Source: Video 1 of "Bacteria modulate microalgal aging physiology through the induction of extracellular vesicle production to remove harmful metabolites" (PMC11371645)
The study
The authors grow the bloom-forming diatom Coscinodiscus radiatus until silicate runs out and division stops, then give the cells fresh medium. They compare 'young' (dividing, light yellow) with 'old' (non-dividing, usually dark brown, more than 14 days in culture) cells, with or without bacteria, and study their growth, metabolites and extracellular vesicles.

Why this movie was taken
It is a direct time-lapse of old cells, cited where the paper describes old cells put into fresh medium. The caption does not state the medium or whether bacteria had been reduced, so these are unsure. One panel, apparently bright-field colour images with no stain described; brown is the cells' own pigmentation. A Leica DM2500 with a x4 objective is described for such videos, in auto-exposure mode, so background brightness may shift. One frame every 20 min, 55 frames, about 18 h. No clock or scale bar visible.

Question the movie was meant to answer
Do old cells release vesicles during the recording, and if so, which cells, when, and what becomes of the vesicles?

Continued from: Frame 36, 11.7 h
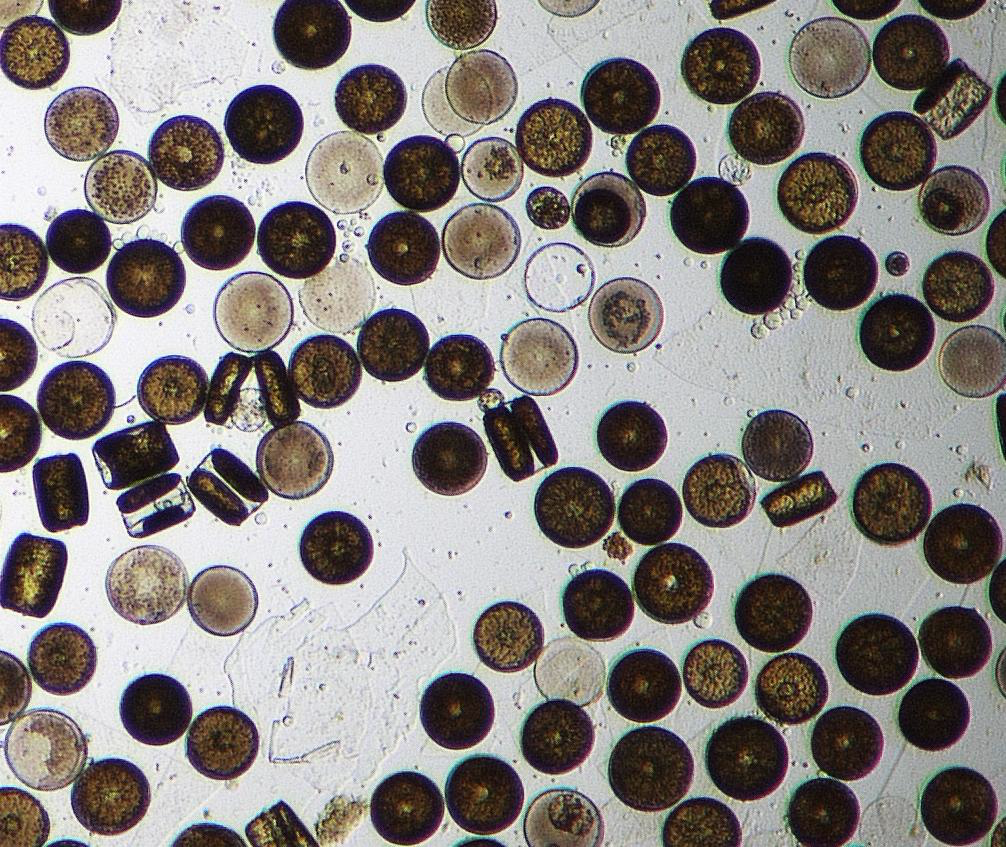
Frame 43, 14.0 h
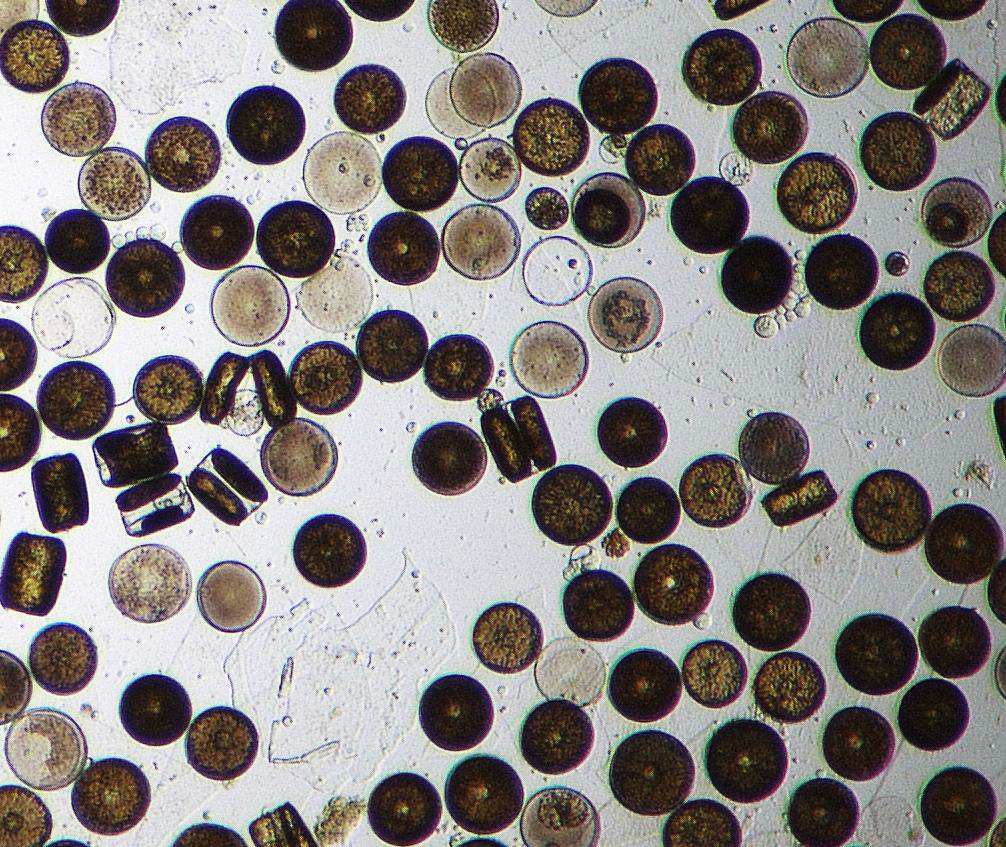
Vesicles outside the aged cells now fuse. Below the very dark cells, two touching bodies at 11.7 h are one elongated body at 12.0 h and a single round one by 12.3 h. Their diameters, about 21% and 23% of a cell's, would give about 28% if their volumes joined, close to what is seen. Merging therefore accounts for that larger vesicle without much swelling.

Elsewhere, vesicles inflate quickly. The spheres on the rim of the dark cell below the ragged clump stay small until 13.0 h, then by 13.3–14.0 h become large, thin-walled, foamy bodies. The small cluster beneath the dark cell at upper middle changes the same way between 12.3 and 12.7 h. Such speed suggests rapid water uptake, fusion or a fresh discharge. The cells keep their pigment and size, which argues against lysis. The ragged clump hardly changes, so it is an unlikely source.

The body between the splayed drum halves enlarges slowly and looks rounder without bursting. The swelling protoplast near the lower edge reaches nearly 60% of its frustule's diameter and remains enclosed; no new cell collapses.

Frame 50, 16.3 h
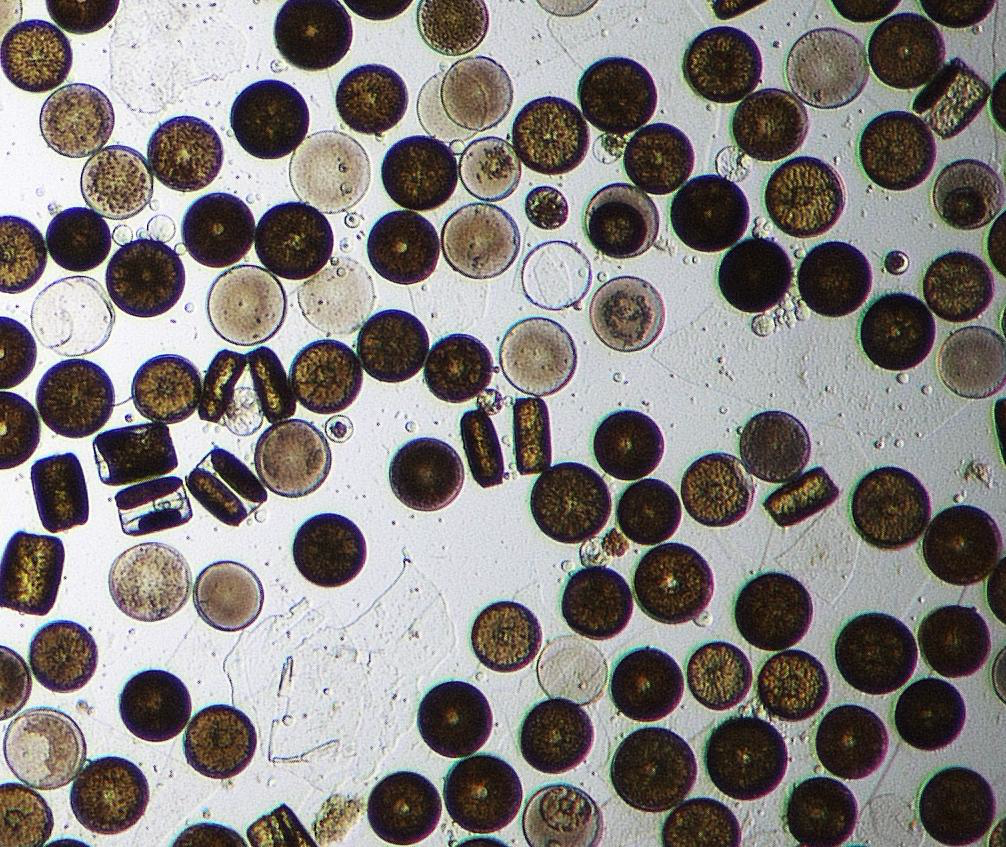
Vesicles outside the aged cells keep fusing and swelling. On the upper-left rim, the string of small spheres at 14.0 h becomes a few larger, clear ones; between 15.0 and 15.3 h a large one absorbs or replaces its small neighbour. It ends up bigger than the two volumes together would make, so it probably also takes up fluid. The cluster on the dark cell below the ragged clump similarly becomes one rounder, granular body.

Release continues as well. In the open gap between two very dark cells and the golden cell at upper right, clear at 15.0 h, one sphere sits on a cell rim at 15.3 h and several by 16.3 h.

A body with dark, plastid-like contents inside a clear rim appears between 15.7 and 16.0 h beside the pale cell below the splayed drum and persists. No neighbour visibly shrinks, so it could have drifted in or been hidden beneath a cell.

The mid-field drum halves swing open from 14.3 h and are apart by 15.0 h, both pigmented, so they were probably sibling cells; only tiny beads sit between them.

Near the lower edge, the granular protoplast is a little larger again.

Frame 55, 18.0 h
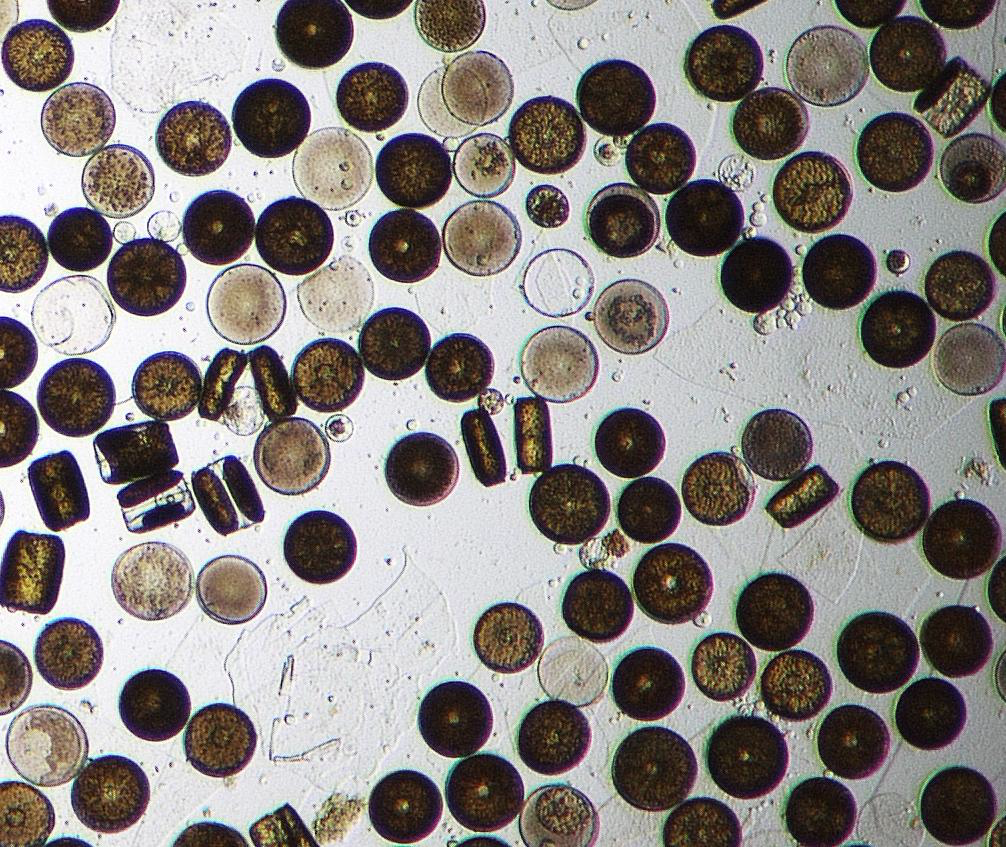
Release has not clearly stopped, and the vesicles persist. In the gap between the very dark cells and the golden cell at upper right, the spheres first seen at 15.3 h become fewer and larger by 16.7 h and line up away from the rim by 18.0 h, which fits fusion and continued shedding into open medium. The larger bodies beside the dark cells and between the splayed drum halves neither disperse nor clearly burst. At upper middle, the foamy body beneath a dark cell gathers its pigmented matter into a dark core inside a clear rim. This suggests how the similar body beside the pale cell, intact for two hours, may have formed.

The paired drum beside that cell swings upright by 17.3 h without separating, so its frustule or girdle still holds both pigmented masses.

Two contracted protoplasts are re-expanding. The one near the lower edge spans almost two-thirds of its frustule, and a darker one at upper middle swells between 17.0 and 18.0 h until only a thin crescent remains empty.

Overall, several pigmented, uncollapsed cells probably shed fluid-rich vesicles that last for hours, some swelling and fusing. No attached bud was resolved, and this movie alone cannot tie release to age.

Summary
Each *Coscinodiscus radiatus* protoplast is enclosed in silica valves and girdle bands, so shed material probably has to leave through a gap, most likely at the girdle. This aged population stays mixed: densely pigmented cells, pale cells, contracted protoplasts and empty frustules. Some round bodies lie outside cells from the start.

From about 4.0 h, clear bodies gather between very dark, intact cells at upper right and multiply into a string of small spheres by 7.0 h. At 6.7 h small granular bodies protrude from the seam of a paired drum; by 8.0 h its halves splay around a foamy body, which grows fast until 9.3 h and then slowly. Between 10.7 and 11.0 h a row of spheres appears along the rim of one dark cell at upper left. Spheres present by 10.7 h on the cell below the ragged clump inflate into foamy bodies at 13.3–14.0 h, and a new group appears at upper right from 15.3 h. Two vesicles fuse between 11.7 and 12.3 h. Most bodies persist at 18.0 h near their likely sources, and the adjoining cells keep their pigment. I saw no clear new lysis and no new cell division, but the mid-field pair, probably siblings from an earlier division, parts by 15.0 h.

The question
The movie largely answers this. Old cells very probably release vesicles, because new bodies appear at the rims of dark, uncollapsed cells and then enlarge, but no attached bud or exit site is resolved. The best evidence is the upper-left rim (10.7–11.0 h), the very dark cells at upper right (4.0–7.0 h), the paired drum (6.7–9.3 h) and the open gap at upper right (15.0–16.3 h). Most dark cells release nothing visible, and sites start hours apart, so release is patchy rather than synchronous, and sometimes sudden. Afterwards vesicles mostly stay close and last for hours; some swell and fuse, and few, if any, clearly burst. The paper's methionine-treated recording shows a similar course: vesicles and pigmented matter suddenly appear along the rim of a dark cell that stays intact, and clear bodies then swell. Without untreated young cells or a known medium here, age, fresh medium and bacteria cannot be separated as causes.

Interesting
1. Contracted protoplasts can re-expand. The lower-edge ball grows from about one-third to nearly two-thirds of its frustule's diameter over 18 h, mostly after about 4.7 h, and becomes granular; one at upper middle swells between 17.0 and 18.0 h, while one at upper right hardly changes. The change is clear, its meaning is not. In plant cells, re-expansion after plasmolysis is a mark of living protoplasts (PMC4844282), so these may be recovering in new medium, but swelling during death is possible. Viability and membrane dyes with osmolarity shifts would distinguish these.

2. Plastids reorganise in some golden cells. A radial pattern at 0.0 h becomes banded by 18.0 h in the golden cell at upper right, with a transverse band already visible at 7.0 h, possibly through light-driven or cytoskeletal repositioning. The change is fairly clear, its cause unknown. Vary illumination and inhibit actin while imaging chlorophyll.

3. Paired cells part in different ways. At the left pair, material leaves the seam more than an hour before the halves splay around the foamy body, so swelling vesicles may push siblings apart. The mid-field pair separates with only tiny beads between its halves, so a large vesicle is not needed. Confidence in the pushing idea is low; side-view imaging with membrane and silica labels would test it.

